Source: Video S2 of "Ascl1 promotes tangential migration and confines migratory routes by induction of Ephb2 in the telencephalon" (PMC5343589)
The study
The authors put genes into the developing rat and mouse forebrain by in utero electroporation and ask whether the transcription factor Ascl1 influences how young neurons migrate. Migration can be radial (toward the cortical plate) or tangential (parallel to the ventricle).

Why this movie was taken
It is the Ascl1 half of a live-imaging pair; the other movie shows the control vector, US2. An Ascl1 expression construct and a GFP plasmid were electroporated together into the dorsal telencephalon of rat embryos at E15.5. Two days later (E17.5) coronal brain slices were cultured and filmed on an inverted microscope. Bright cells in the greyscale image are GFP-positive, electroporated cells. Single panel; LV with a white outline is the lateral ventricle. A red arrow and a yellow arrowhead mark cells chosen by the authors. One frame every 6 min; the printed clock runs from 5 h to 11 h of recording. Scale bar 100 µm.

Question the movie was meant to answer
In which directions, and how fast, do GFP-positive cells given Ascl1 move within the slice?

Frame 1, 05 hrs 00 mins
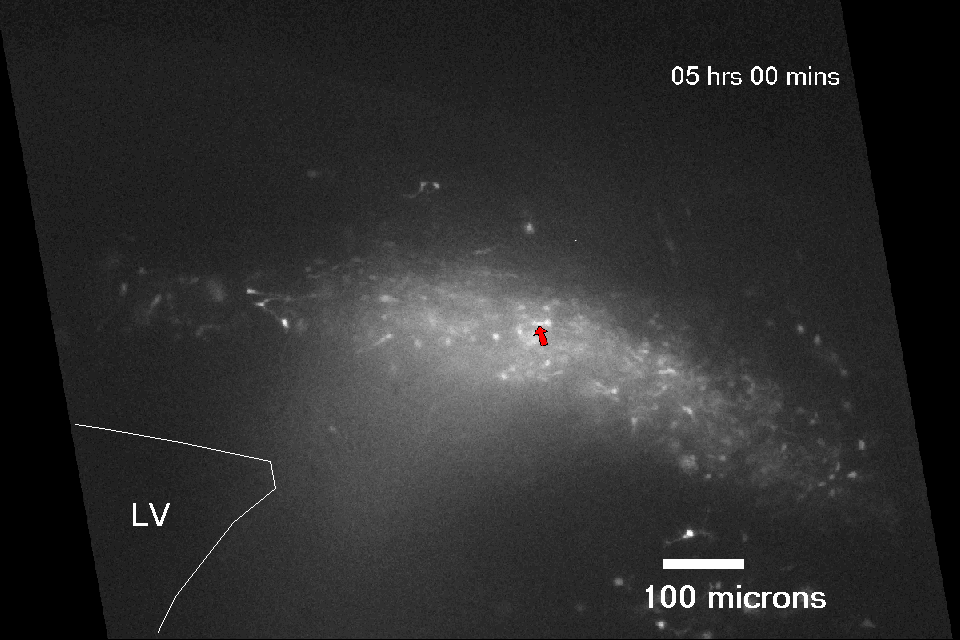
The dorsal telencephalon builds cortex from radial glia lining the lateral ventricle. Their daughters usually pass through a multipolar stage in the subventricular and intermediate zones, then become bipolar and climb radial glial fibres to the cortical plate. Tangential travel, parallel to the ventricle, is better known from interneurons born in the ventral forebrain, where Ascl1 is normally abundant. Here Ascl1 has been forced into dorsal progenitors and their progeny, and the experiment asks whether these cells still head outward or turn sideways. GFP reports electroporated cells, not Ascl1 level or cell identity.

Two days after electroporation, and five hours into filming, most labelled cells have already left the ventricular wall. They occupy a dense band, probably intermediate zone, that arches over the ventricle's lateral angle and runs several hundred micrometres down the lateral side. Only scattered cells lie farther out toward the pia, so few have reached the presumptive cortical plate in this view. Several cells and processes, including the bright elongated profile at the arrow, lie along the band, which suggests tangential orientation. Others lie deep to its lateral part, and a few at its medial end have branched processes. The haze is probably out-of-focus GFP-filled cells and fibres. Orientation alone does not establish direction or speed, which need the later frames.

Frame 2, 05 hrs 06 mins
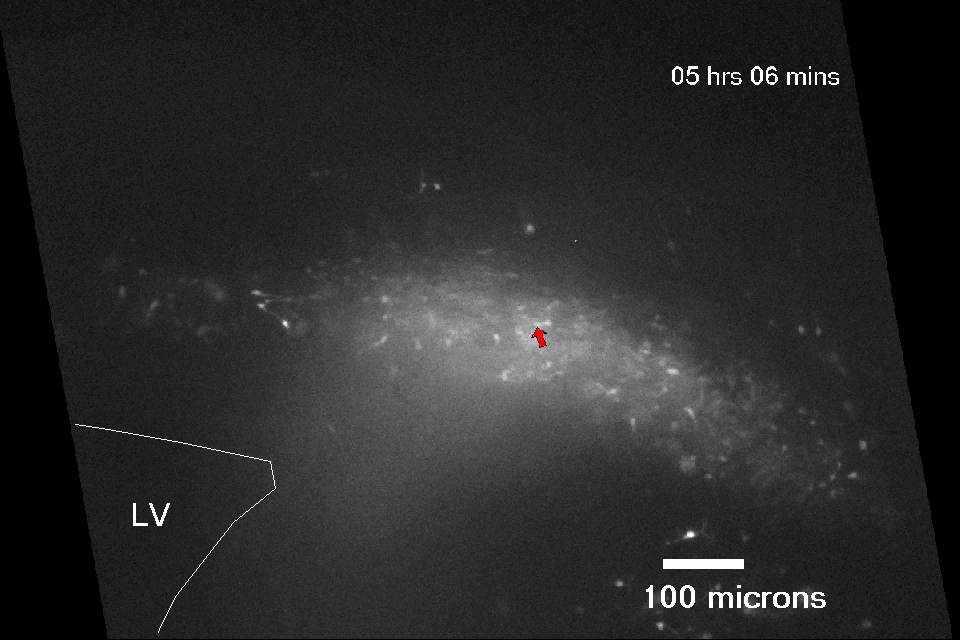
Most labelled cells barely advance in these six minutes, while a few take small steps or change shape, as expected if young neurons move in steps. In other migrating neurons, a leading process explores first, then microtubule motors and actomyosin pull the nucleus and cell body forward; between such steps the soma can sit still. The arrowed cell keeps its elongated profile along the band and shifts by at most a few micrometres, too little to assign it a direction or speed.

At the medial end of the band, the upper bright profile of the branched group lies about 8 µm farther lateral, in the direction of its thin process, while the bright soma below it stays put. It is compact, so it may be a small cell body stepping along that process, although shortening of a process would look similar. On the pial side, one cell of a close pair starts to show a short pialward process. Far laterally, the lower cell of another pair steps about 9 µm pialward. Within the lateral band, one elongated profile looks shorter and is centred slightly farther lateral, a possible tangential step that needs later frames to confirm.

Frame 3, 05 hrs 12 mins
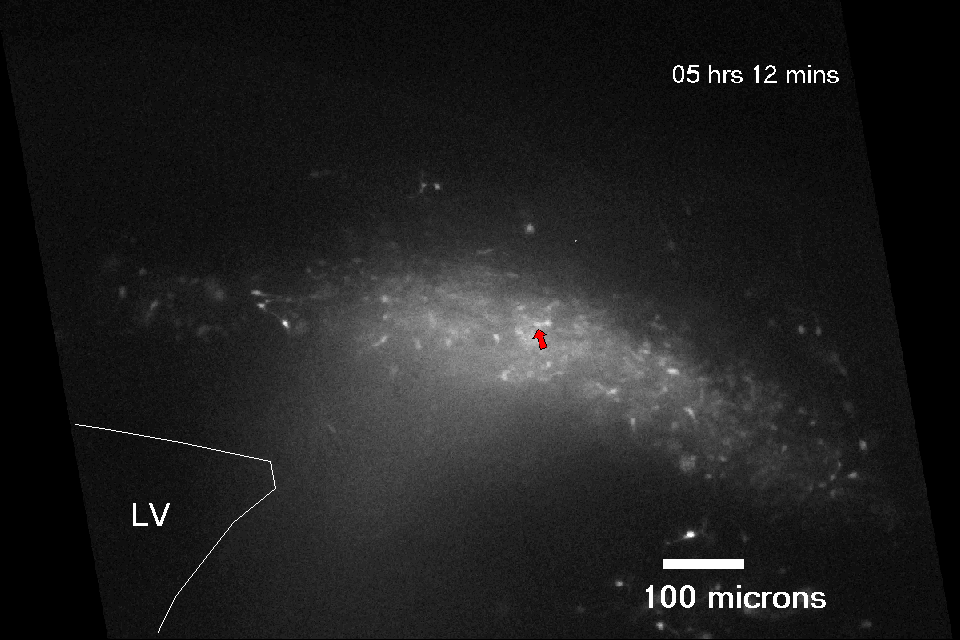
The neurons' behaviour over these six minutes cannot be judged, because this image repeats the previous one, only dimmer: even its fine background grain is the same, although the clock has advanced. The unchanged places of the arrowed cell, the branched cells at the medial end of the band, the elongated cell in the lateral band and the scattered pial cells therefore do not show that the somata paused. The dimming does not indicate GFP loss either.

The possible sideways step in the lateral band remains unconfirmed. A pause would in any case say little about direction: a neuron averaging 20 µm/h would cover only 2 µm here, close to what this view can resolve. Any change in the next image may have built up over twelve minutes, since 05:06, and any effect of Ascl1 must be judged from displacement over many frames and against the US2 control.

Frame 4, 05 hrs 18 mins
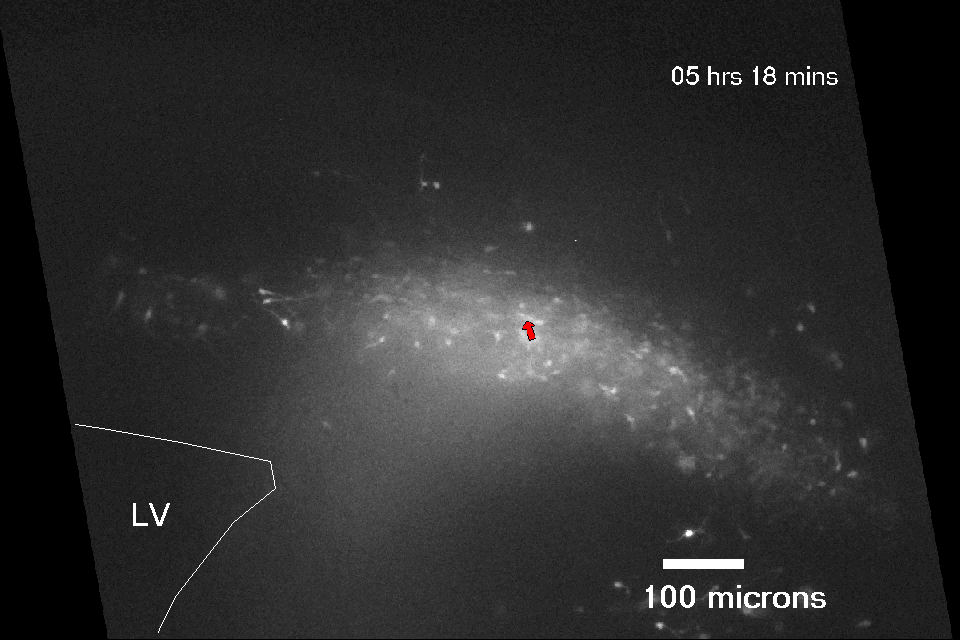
Some neurons have now taken a step, and in different directions, although the changes may have built up over the twelve minutes since 05:06. At the arrow, the elongated profile reaches 10–15 µm farther medially along the band while its lateral end barely moves, a first possible tangential advance by a cell that had overlapped a neighbour. In the medial branched group, the two small bright bodies sit 7–9 µm farther laterally, as if drawn along their laterally pointing processes, while the lower soma stays put.

Pial to the band, movement is more outward. One cell of the far lateral pair, which had a thin pialward process, appears about 30 µm pialward and slightly medial while its partner holds still. This is probably a burst of nuclear translocation, and not a sustained speed. A fainter cell above the band has risen about 12 µm beneath a thin pialward process, and one of the medial pair now shows a pialward process about 30 µm long. Some labelled cells therefore still seem to move radially despite the Ascl1 construct.

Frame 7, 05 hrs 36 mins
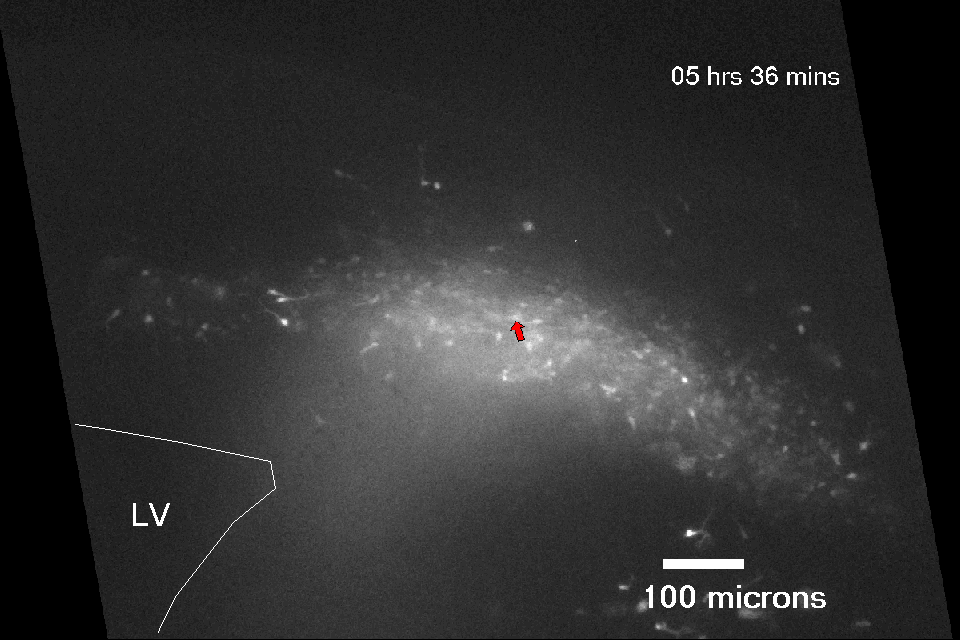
Young neurons are now advancing along the band in both directions, so tangential movement no longer rests on orientation alone. The arrowed cell, now a faint profile, moves about 15 µm medially, while the bright elongated cell beside it stays put, so the two are probably separate neurons. In the medial group, the two small bright bodies advance about 13 and 17 µm laterally behind their pointed processes, in repeated steps of about 6 µm or less, which supports their being cell bodies. In the lateral band, a bright cell stretches, then rounds up about 15 µm farther laterally, as expected if the nucleus is pulled into a leading process.

Well pial to the band, a faint cell also jumps about 25 µm laterally. The far lateral cell's outward burst has not continued; it has shifted slightly medially. These advances equate to roughly 40–90 µm/h, but pauses will lower longer averages, and attributing the directions to Ascl1 requires the US2 control.

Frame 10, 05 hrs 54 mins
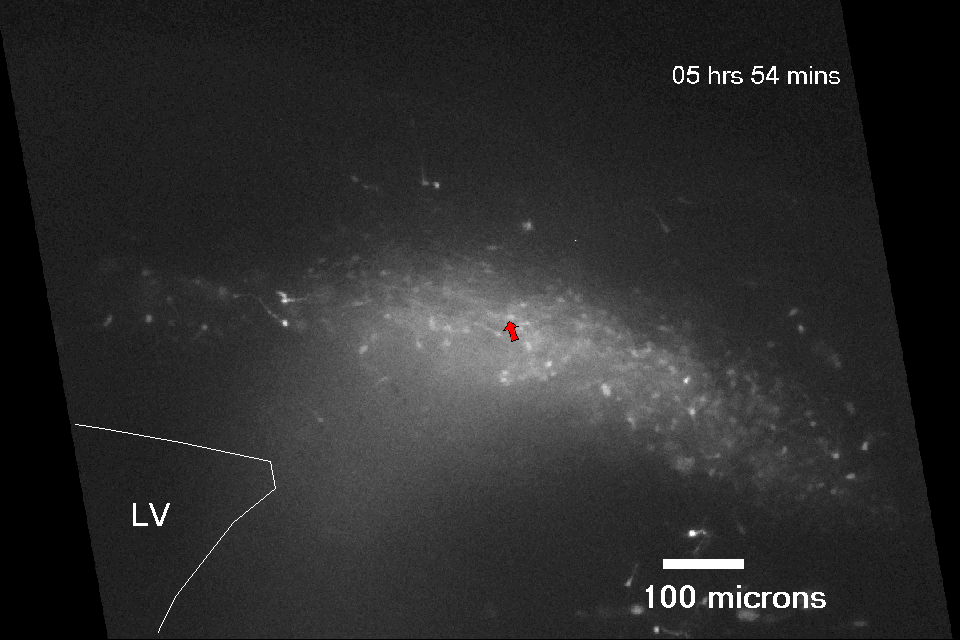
The neurons keep moving in steps, each on its own schedule. The authors' tracked cell advances another 7–8 µm medially (about 25 µm/h), while the lateral-band cell that had just jumped barely moves. In the medial group, the upper cell body moves about 12 µm laterally and catches up with its neighbour. The lower soma still does not move, but its process reaches farther back medially, probably exploring before any nuclear move.

Pial to the band, the faint cell goes another 20 µm or so laterally, mostly in one six-minute burst, and the upper cell of the far lateral pair steps about 15 µm medially. Tangential travel therefore also occurs outside the band. Another lateral cell stretches pialward, but its soma has not clearly advanced. Deep to the band, an elongated cell rounds up at its medial end, consistent with nuclear translocation or simple process retraction. Opposed directions in neighbouring tissue argue against slice drift.

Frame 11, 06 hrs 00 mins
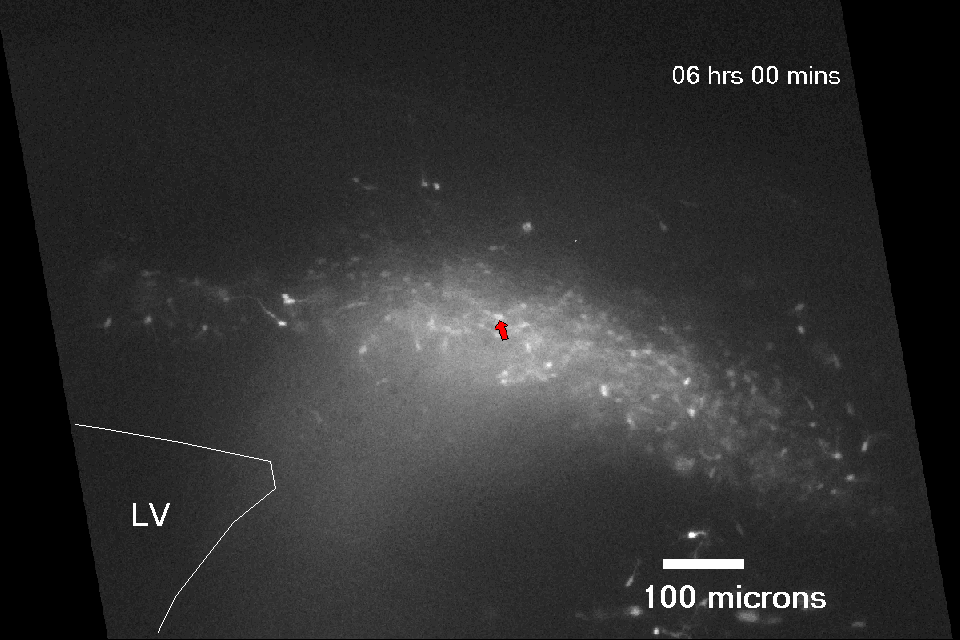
The tracked neuron now makes its fastest step so far, following the band medially by about 12–15 µm in six minutes. That is equivalent to 120–150 µm/h, against about 25 µm/h over the previous interval, so this is probably a nuclear translocation burst and not a cruising speed. Its body also looks more compact, though the band is slightly sharper in this frame.

In the medial group, the two lateral-moving bodies now lie so close that they look like one. The lower soma shifts only a few micrometres toward its medial process, too little to count as following it.

Radial behaviour persists too: the lateral cell that had stretched pialward draws its soma roughly 5 µm that way, and two cells on the deep side of the band appear to extend pialward processes without moving. The upper cell of the far lateral pair reverses, going about 10 µm laterally and pialward, so its earlier medial step was not committed travel. Such reversals could reflect a cell sampling routes.

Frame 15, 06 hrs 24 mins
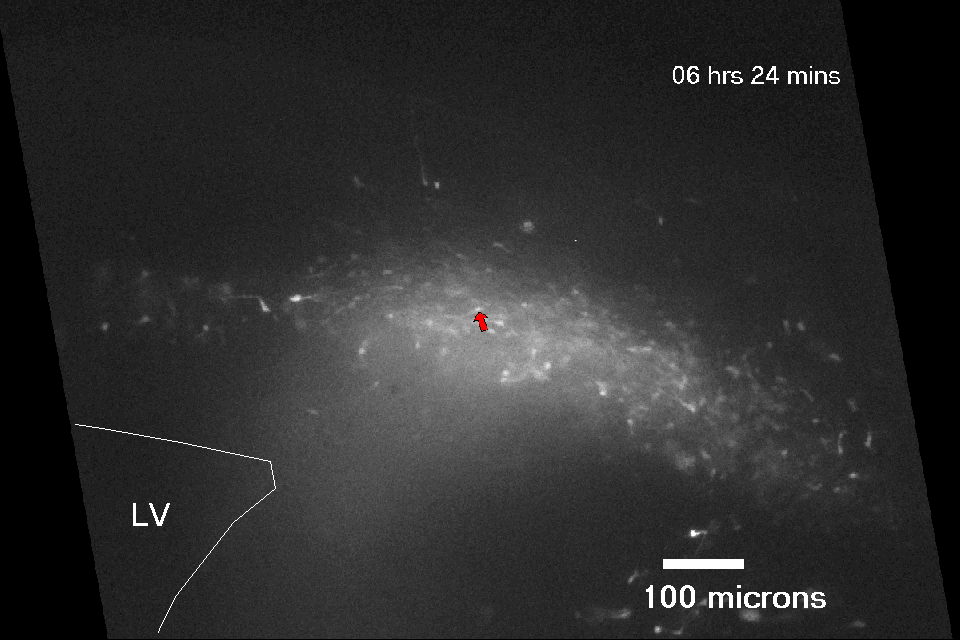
The tracked neuron is now making sustained tangential progress. It travels about 27 µm medially along the band, fastest in the first 12 minutes and almost stopping in the last six. Since 05:36 it has averaged roughly 60 µm/h, pauses included. This is within the range reported for tangentially migrating interneurons, but attributing it to Ascl1 still needs the US2 control.

The medial group splits. The lower soma, stationary for an hour, moves about 30 µm medially and pialward along its exploring process, mostly in one early burst. This supports nuclear translocation behind a leading process. The bright bodies beside it go about 10 µm laterally.

Radial activity continues. One cell of the medial pair on the pial side shows a long pialward process, though its soma stays put, and a far lateral cell stretches pialward late. The upper cell of the far lateral pair reverses again, moving nearly 30 µm inward and medially, so its earlier outward burst was not committed radial migration.

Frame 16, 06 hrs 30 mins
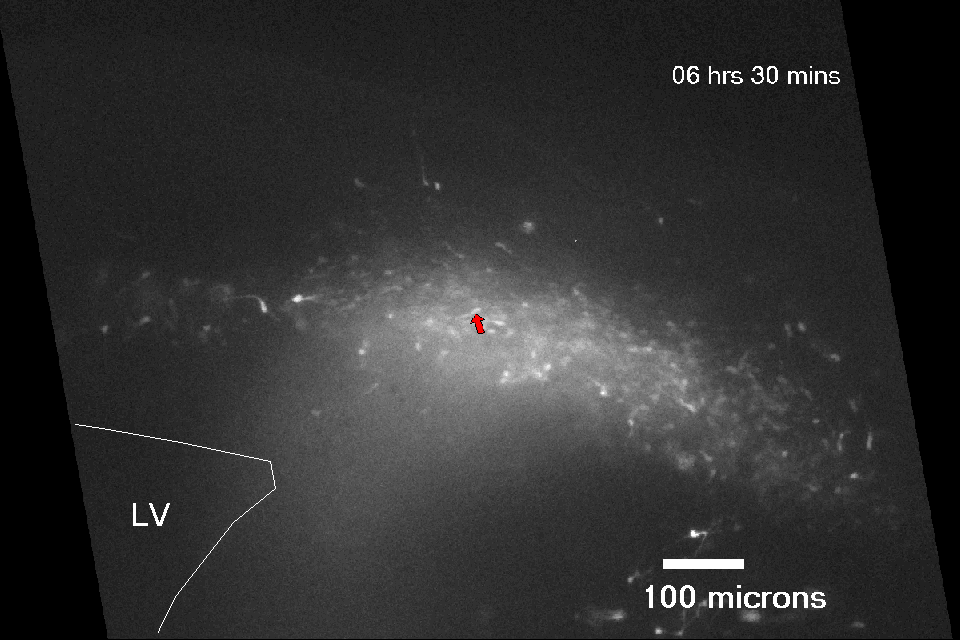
Most labelled neurons pause during these six minutes, including the tracked one, which extends the near-stop seen at the end of its last run. Its body moves no more than 2–3 µm, too little to count as a step, but it looks more elongated along the band and a faint thread now appears on its medial side. This is probably a leading process still pointing along the tangential route. The bright neighbour also holds its place.

In the medial group, the lower soma rests after its long step. The visible part of its process shortens and curves, either through remodelling at the tip or because the end leaves focus. The bright bodies beside it barely move.

On the deep side of the band, two cells show clearer pialward processes without outward movement of their somata, so radial exploration continues. Slightly sharper focus, which also reveals long fibres deeper in the slice, could explain some of this apparent extension.

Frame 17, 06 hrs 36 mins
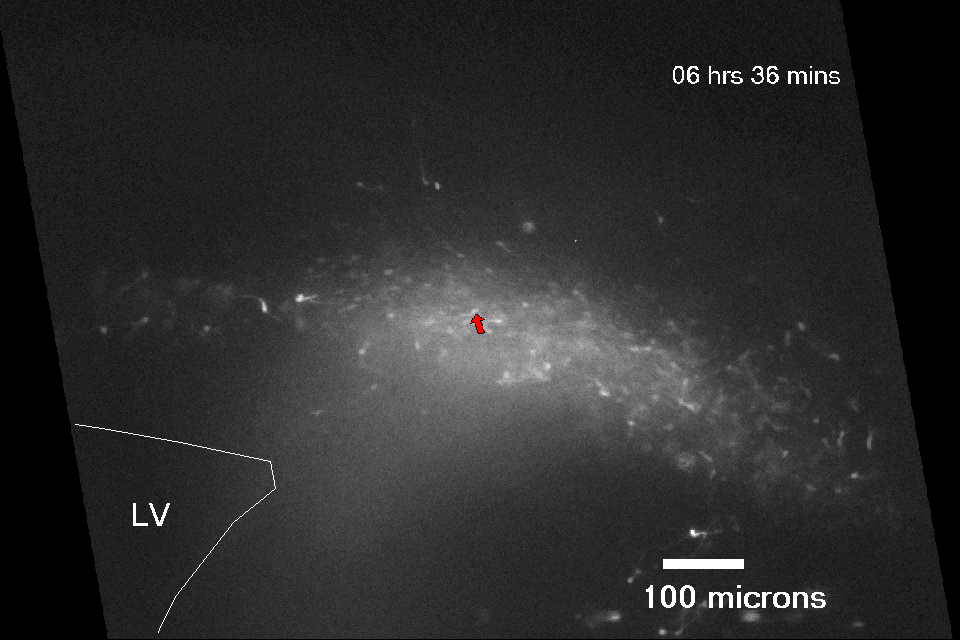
The tracked neuron remains between nuclear steps, now for a third six-minute interval. Its body holds position and looks rounder, while a faint medial thread persists, so it probably keeps a leading process on its tangential route. The bright neighbour also stays put.

Exploration continues where somata are still. On the pial side, a medial cell now shows a process about 25 µm long pointing laterally, although its body barely moves. Deep to the band, a thin process becomes clearer between clustered cells, parallel to the band; their somata do not advance, so focus could explain this. A nearby lateral cell's body lengthens toward its pialward, medial process without a clear step.

In the medial group, the bright bodies creep about 5 µm laterally. In the far lateral pair, one cell keeps its place while the other, which made the outward burst, stretches and slides about 10 µm toward the ventricle. Its inward movement, begun after 06:06, therefore continues.

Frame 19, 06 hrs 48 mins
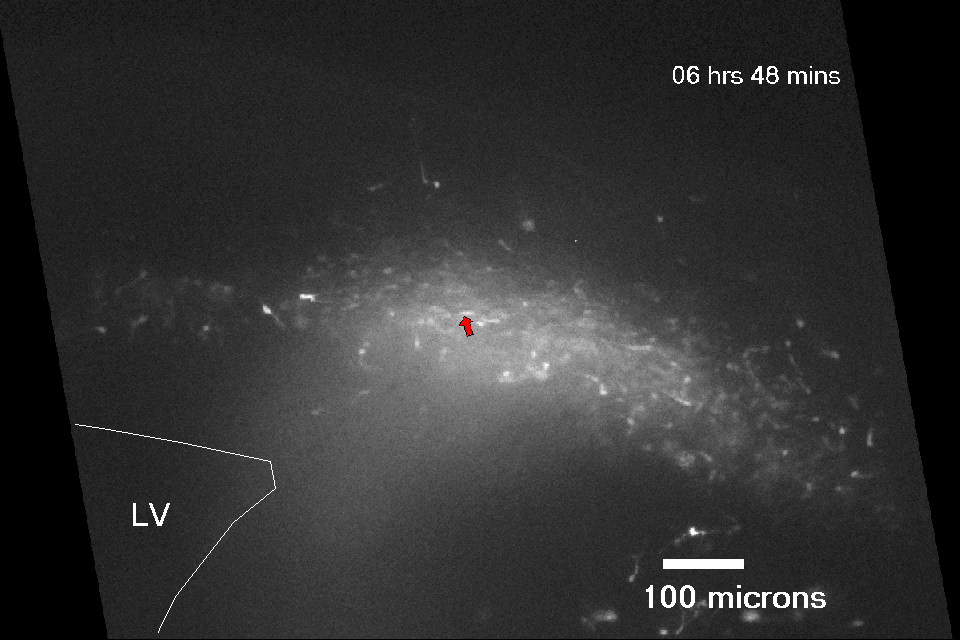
The tracked neuron ends its pause and steps medially again, by about 10–15 µm over the 12 minutes. Its body draws out along the band as it goes, as expected if the soma is being pulled along the medial process it kept while resting. The bright neighbour, stationary until now, also shows its brightest part about 15 µm farther medially with a thin tail behind. That suggests its soma has begun the same tangential route, although process extension or overlap with a small body just deep to it remains possible.

In the medial group, the lower neuron draws its medial process back to a stub, while the faint process that trailed laterally and toward the ventricle becomes thicker and longer. Its body shifts only a few micrometres that way, so it has probably repolarized before moving, by promoting its trailing process to the leading role. The bright bodies beside it advance about 10 µm laterally.

Pial to the band, the medial cell that had extended a lateral process moves about 12 µm along it, so exploration preceded tangential displacement here. Far laterally, the inward-moving cell advances about 9 µm and rounds up behind a thin process that runs toward the ventricle, while an elongated cell nearby rounds up at its pialward end, a possible short radial step.

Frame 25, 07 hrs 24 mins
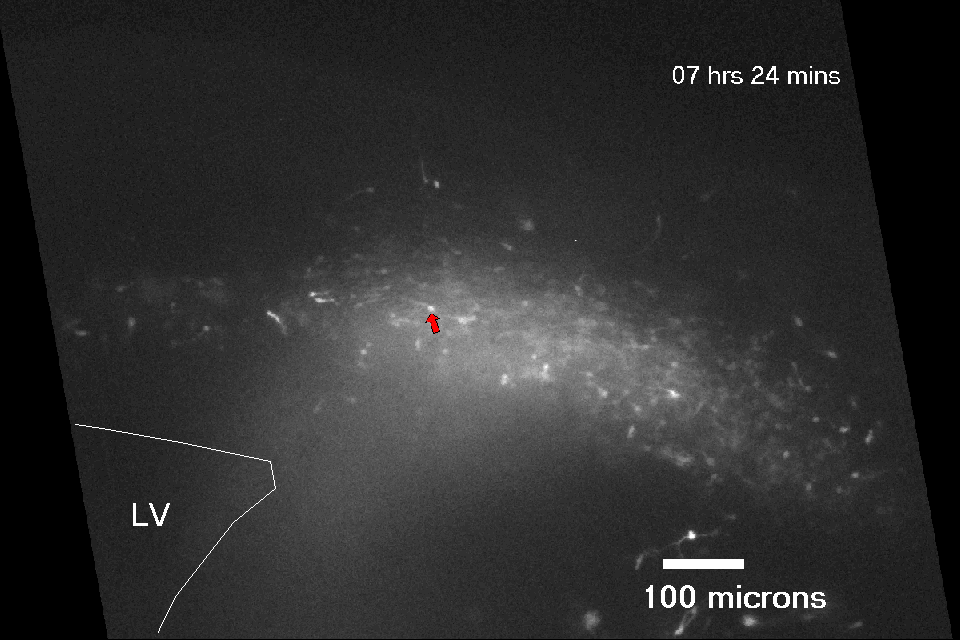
The tracked neuron keeps its tangential heading and is still moving in steps. It goes about 40 µm farther medially, starting slowly, then covering nearly 20 µm in one six-minute burst before smaller steps. Its average since 05:36 therefore stays near 60 µm/h. After the burst it shows a medial process angled slightly pialward, then ends with a compact soma, as expected if the nucleus repeatedly catches up with a leading process. The bright neighbour's body follows about 20 µm medially, so its earlier advance was probably migration, not just process growth.

The far lateral cell that had sent a process toward the ventricle now follows it, moving its soma about 27 µm inward, nearly all between 07:00 and 07:12. It has thus reversed its first outward burst completely. In the medial group, the bright bodies separate into two profiles and move about 15 µm laterally, while the lower soma creeps up to 10 µm along its process toward the ventricle, supporting repolarization. In the lateral band, an elongated cell rounds up about 10–15 µm medially and pialward.

Deep to the band, clustered somata stay put while their connecting process disappears, through retraction or loss of focus. Directions thus remain mixed.

